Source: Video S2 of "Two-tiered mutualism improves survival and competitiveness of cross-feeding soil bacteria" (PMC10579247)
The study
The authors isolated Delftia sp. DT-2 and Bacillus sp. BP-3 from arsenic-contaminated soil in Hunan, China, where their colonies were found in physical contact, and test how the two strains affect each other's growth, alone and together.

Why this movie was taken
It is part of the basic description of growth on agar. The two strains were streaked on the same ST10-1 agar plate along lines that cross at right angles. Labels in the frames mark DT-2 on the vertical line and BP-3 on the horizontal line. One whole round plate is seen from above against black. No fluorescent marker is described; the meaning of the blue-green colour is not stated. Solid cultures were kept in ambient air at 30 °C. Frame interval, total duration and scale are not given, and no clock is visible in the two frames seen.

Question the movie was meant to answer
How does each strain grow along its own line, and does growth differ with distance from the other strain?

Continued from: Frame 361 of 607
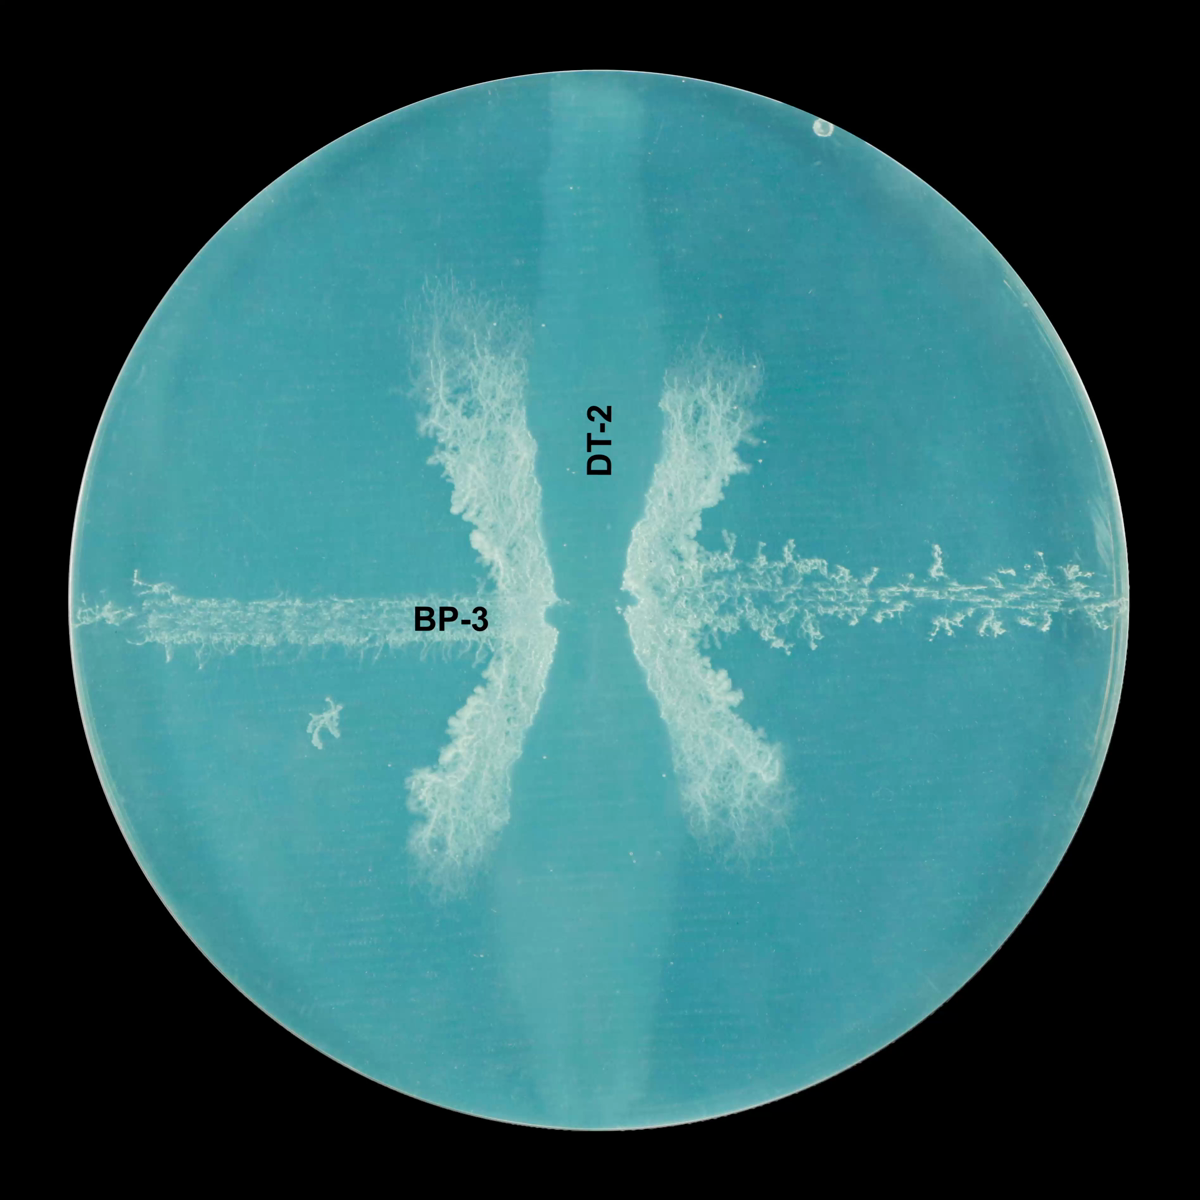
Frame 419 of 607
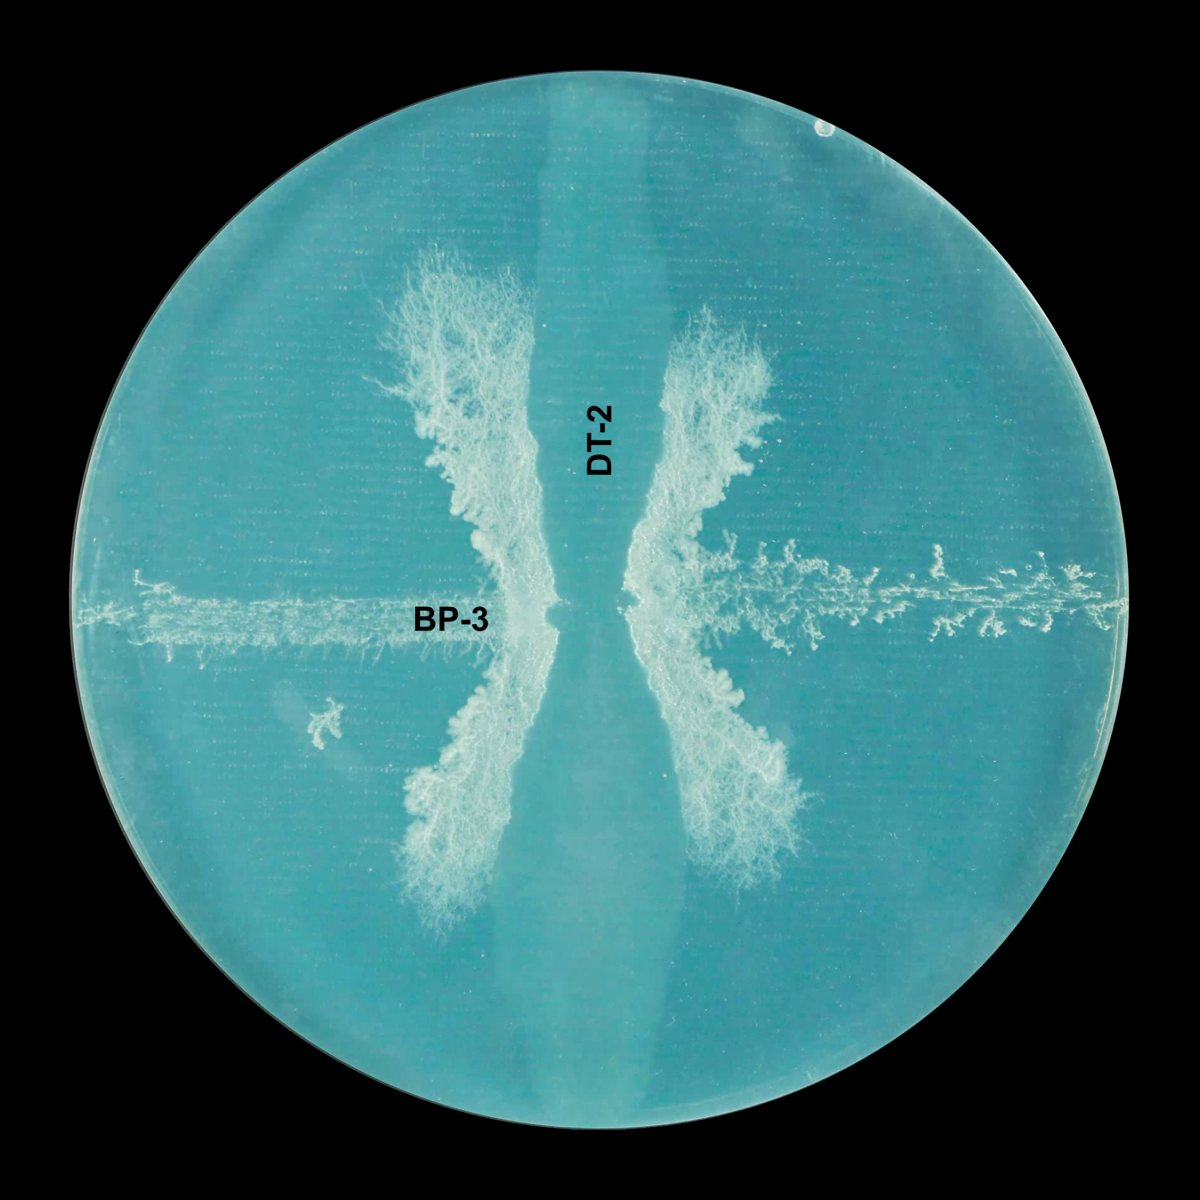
BP-3's front broadens as well as lengthens. All four wing tips advance along DT-2's flanks and the fringe becomes a dense mesh. Discrete strands also push toward the rim, most clearly from the outer side of the leading tip and just behind it. Young cells there probably still have enough nutrients to send chains into unused agar, whereas the older lobed edge barely changes.

This qualifies my earlier view that the favourable zone keeps a fixed narrow width: it may be widening as DT-2's effect builds up, or chains may carry growth slightly beyond it. The tips do not advance alike. Between the two clearest photographs here, the wings on the leading half of DT-2's line gain about 3.5% of the plate's width and the other two about 2%, so local conditions matter alongside any shared influence.

The distal strands and isolated tuft keep their outlines; the haze appearing beside the tuft is probably condensation or imaging. DT-2 widens by about a tenth near and beyond the tips but not between the inner wings, and BP-3 still does not visibly enter its band.

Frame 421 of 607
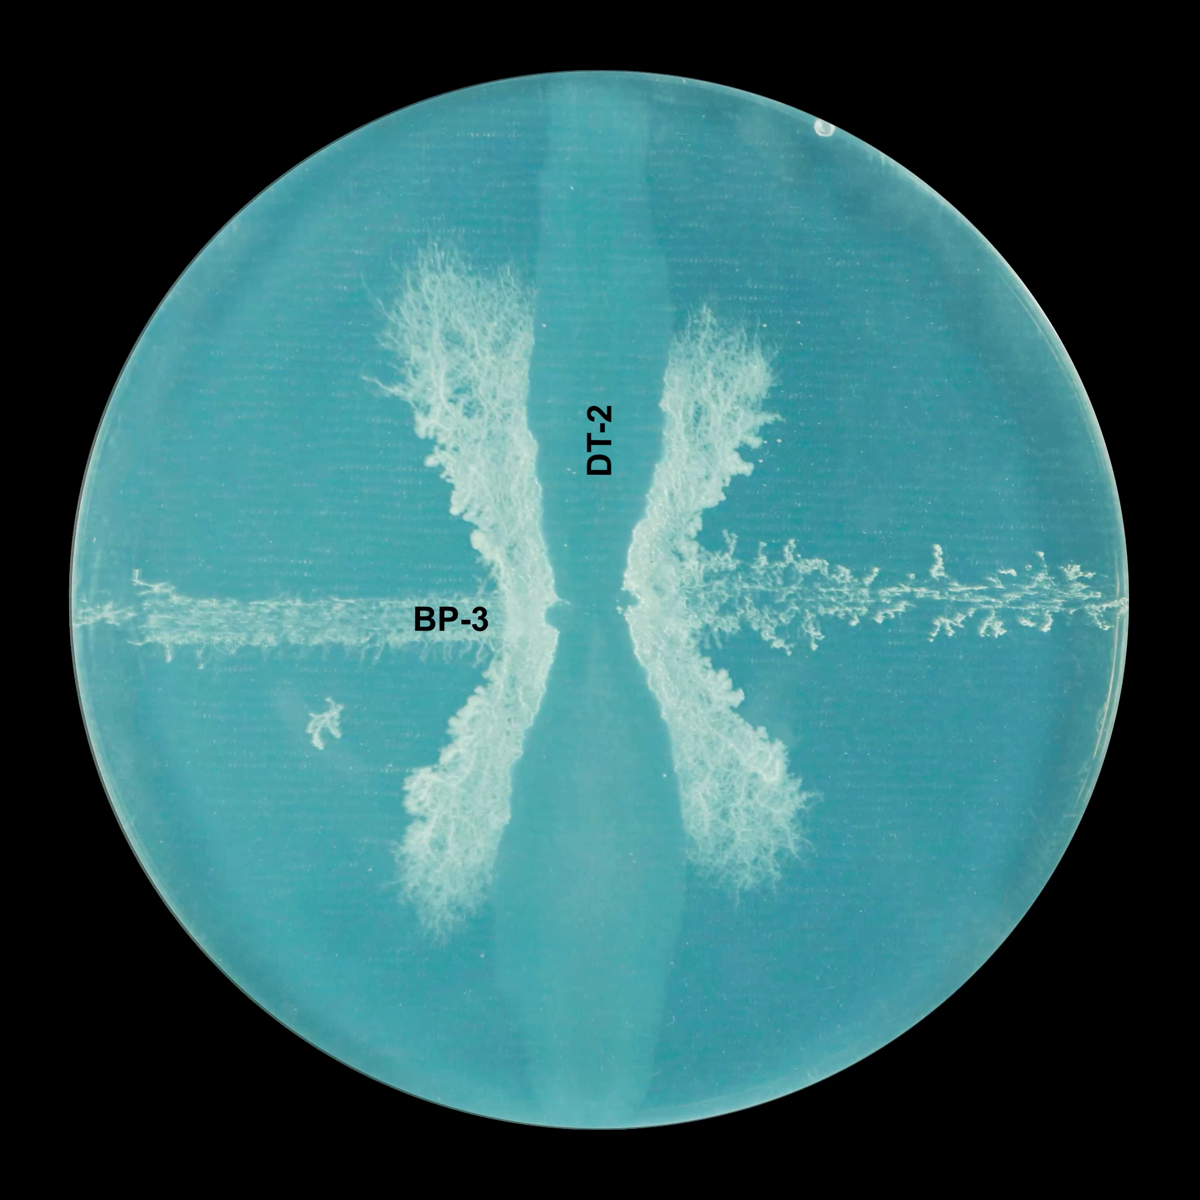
BP-3 shows no measurable advance over these two frames. They sit inside a dissolve between photographs, so this neither shows that the front has slowed nor that it is still moving. The strands pushing toward the rim and the fringes at all four wing tips keep their places.

On the arm with sparse distal growth, each tuft keeps its outline right up to the dense wing. The recent broadening at the tips has thus not been matched by renewed spread of older cells along the line. The haze beside the isolated tuft has faded while the tuft stayed unchanged, which supports condensation or imaging over new growth. DT-2's upper flank stands out slightly more, but with the plate-wide tone shift this does not show spreading.

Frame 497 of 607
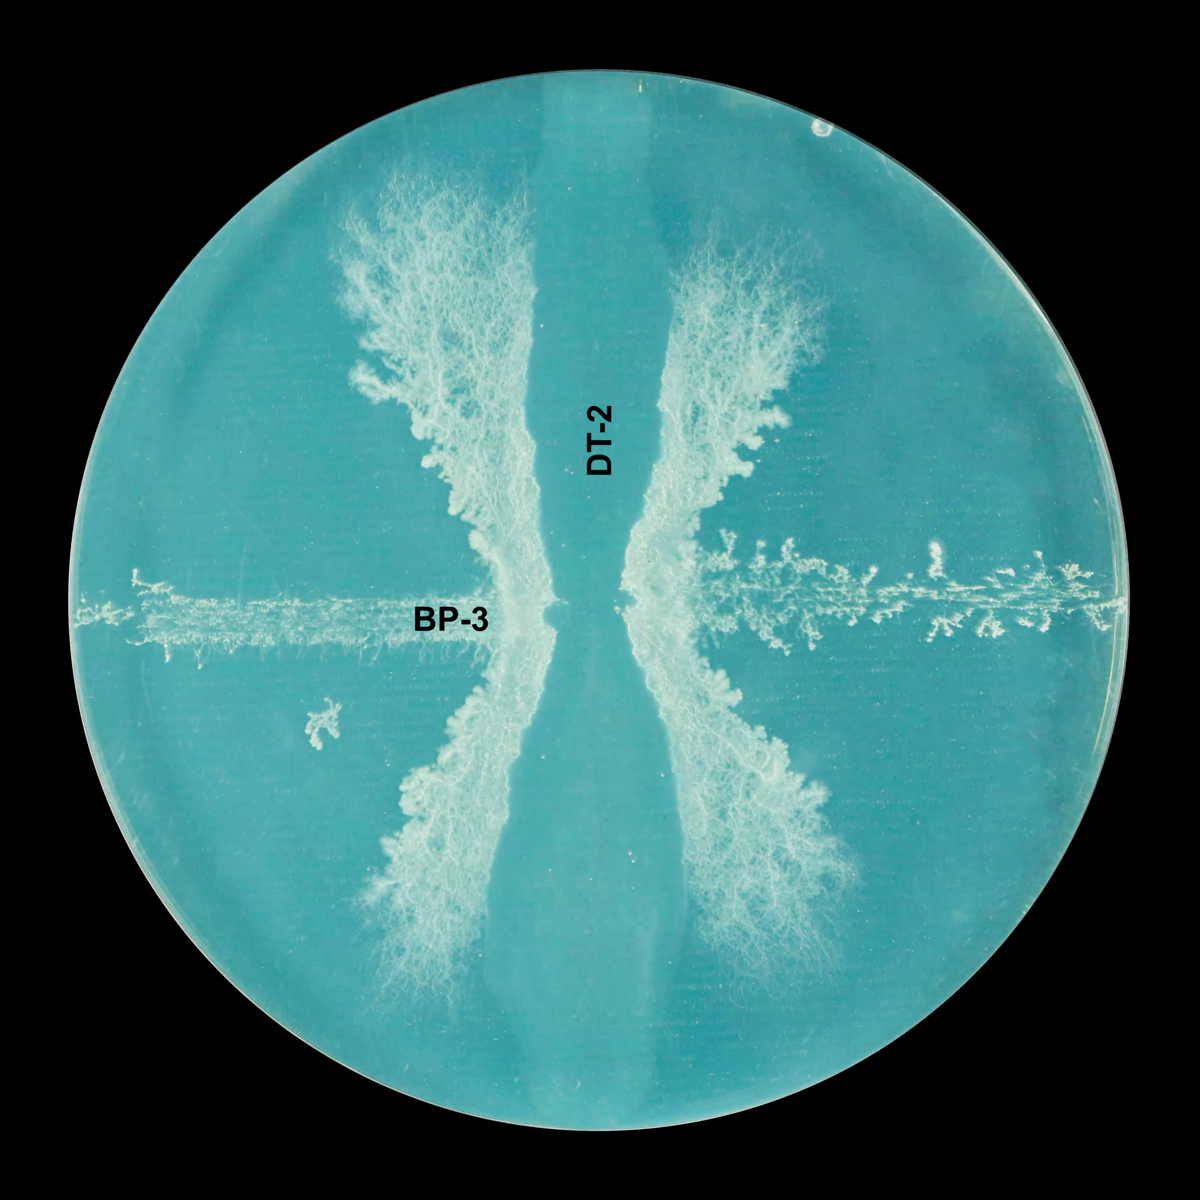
BP-3's four fronts keep advancing along DT-2's flanks, each by about 3-6% of the plate's width between the first and last clear photographs here, so no wing has stopped and none runs far ahead. The faint fringes seen midway and at the end are later photographs fading in, so they do not show pulses of growth. In the clear views the margin is made of separate strands with a close mesh behind it, which fits chains extending first and daughter cells filling the gaps.

The tips now fan well toward the rim, so the favourable zone is not fixed in width. DT-2's effect may have spread farther, or chains may carry growth beyond it. Side strands on the leading wing thicken into blunt lobes, suggesting that the lobed outer edge marks where earlier outward growth stalled.

The distal strands and isolated tuft still do not spread, although their strands look thicker and brighter than when they first appeared, so some cells there may be dividing in place. DT-2 still creeps outward near the rim, where BP-3 has not yet reached its flanks, by under a tenth. BP-3 still does not visibly enter its band.

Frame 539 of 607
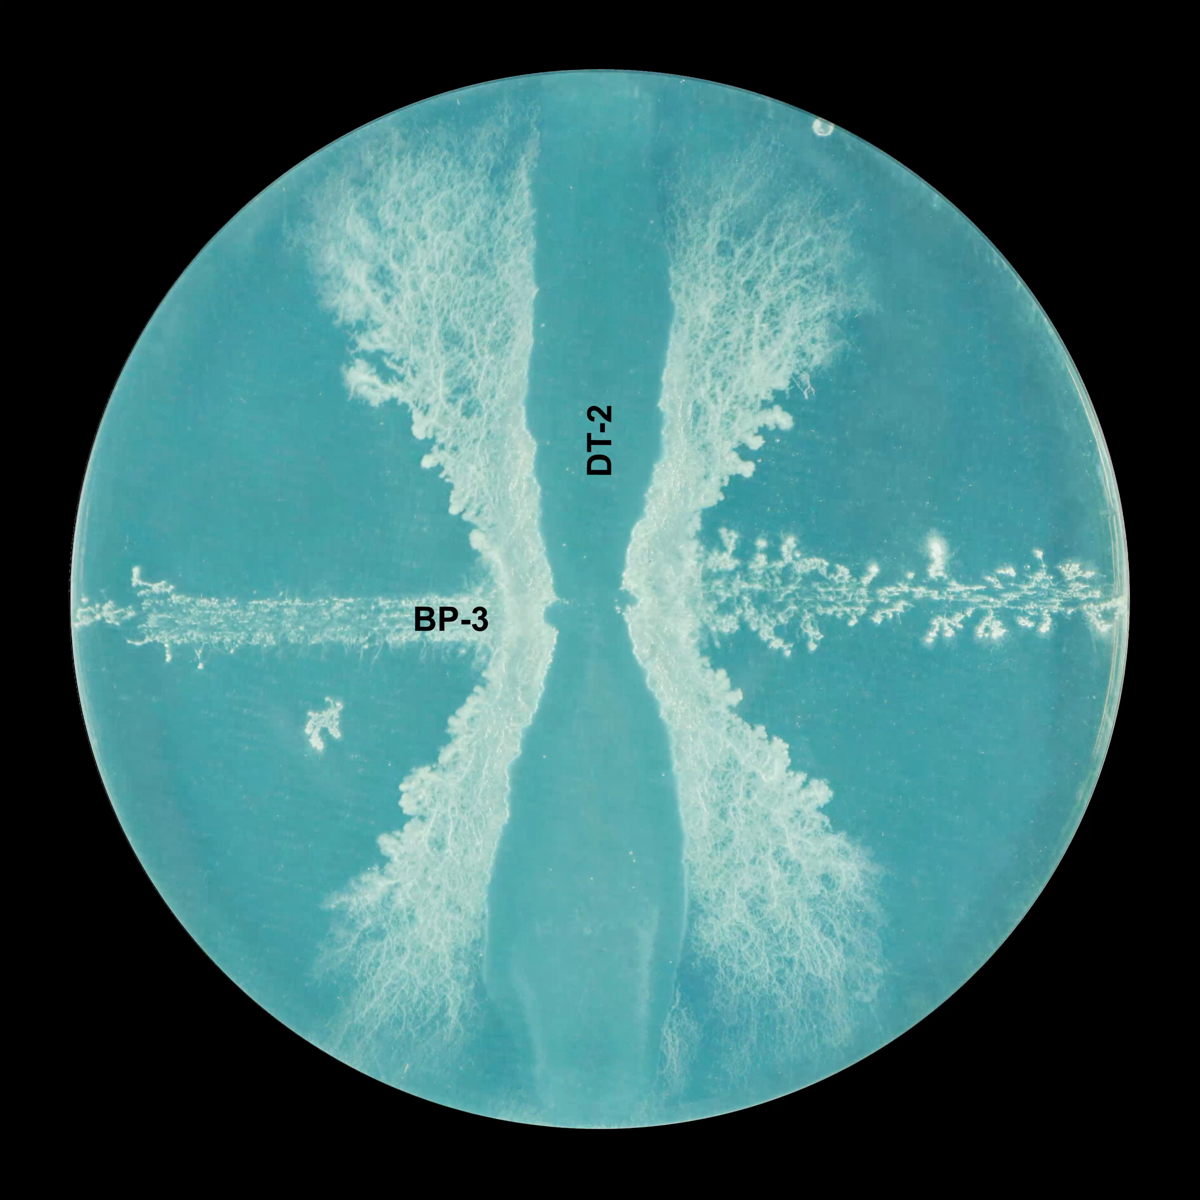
BP-3 now spreads over most of the agar near DT-2's outer line. All four wing fans reach farther toward the rim, along DT-2's flanks and away from them, and the previously lagging wing gains strongly, so its cells were not permanently limited. The faint outermost fringe is a later photograph fading in, so its timing does not show a cycle of spreading and thickening.

Beside the outer DT-2 band, one narrow plume of strands runs ahead of its wing. Proximity to DT-2 therefore still seems to favour extension, even as the broad fans show that growth can proceed farther away. The plume could be a side branch following a moist border.

DT-2's margins hardly move, but in the half carrying the plume its band develops a brighter ridge set in from the edge. Cells are probably piling up there, perhaps in a second round of growth, though a change in cell packing or secreted matrix would look similar.

Several distal tufts on the sparse arm brighten and gain soft edges, mainly on their outward sides, and the isolated tuft enlarges too. Cells that had only held their outlines may be spreading again, but condensation or blur could look similar. BP-3 still does not visibly enter DT-2's band.

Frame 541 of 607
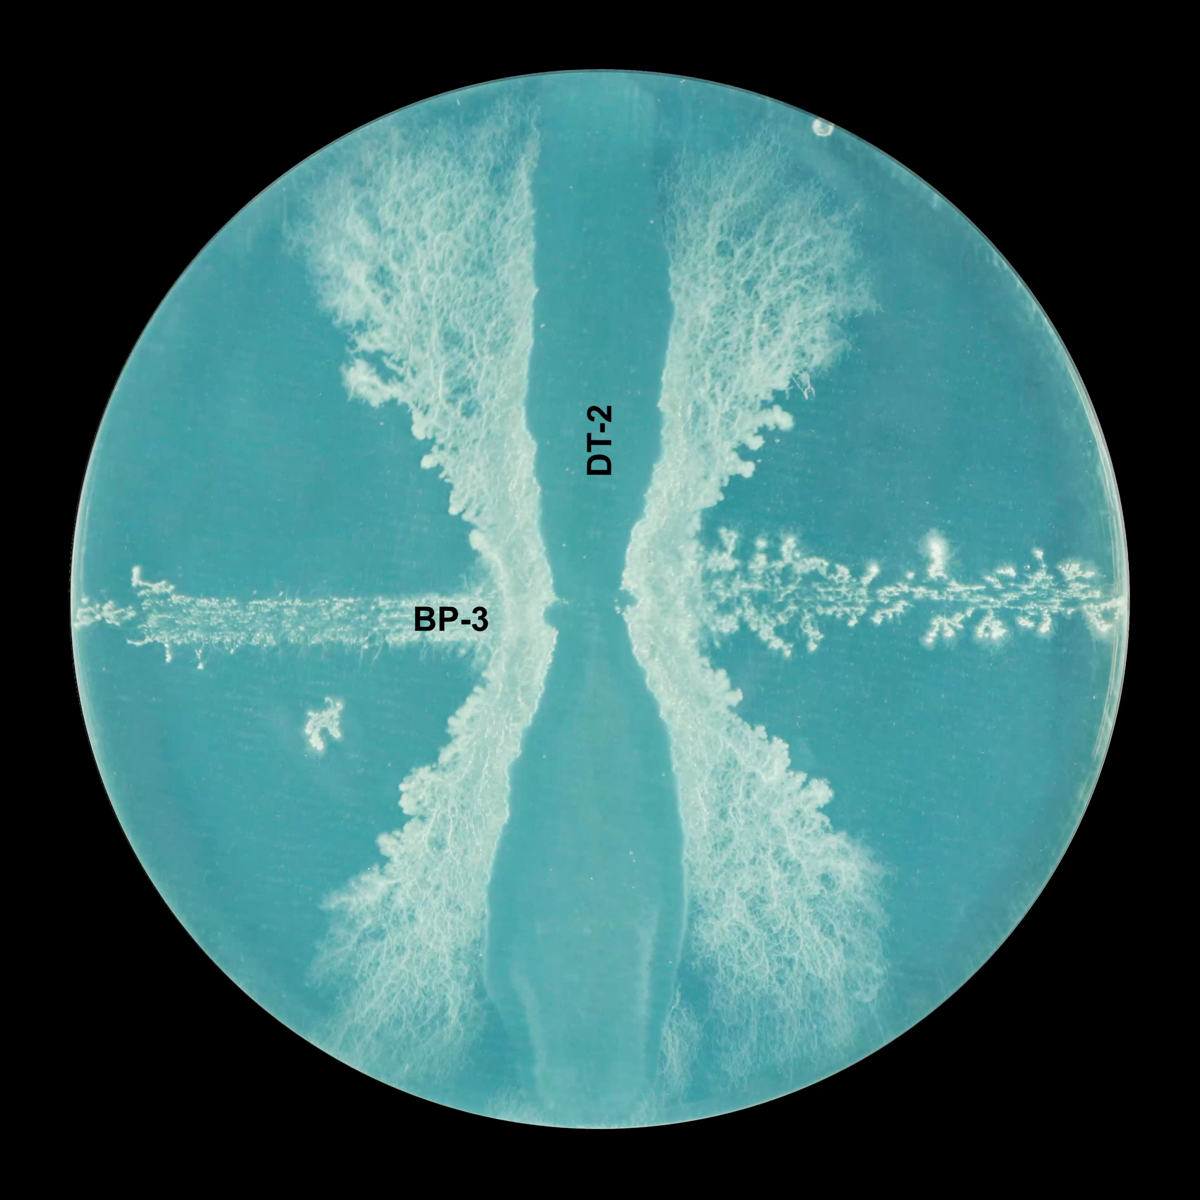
BP-3 shows no reliable advance over these two frames. The faint strands at the outer edges of the fans look clearer, but a later photograph is fading in and the image is refreshed between these frames, so this is not growth caught in motion. The mesh behind them keeps its layout, with separate strands at the margin and closer packing inside.

The narrow plume beside DT-2 looks marginally denser but does not lengthen. The distal tufts keep their soft, bright edges. Because the blend holds the outline of the later photograph, those edges belong to it and are not a single-frame blur, though whether the cells are truly spreading remains unproven. DT-2 keeps its margins and the brighter ridge inside them, and BP-3 still does not visibly enter its band.

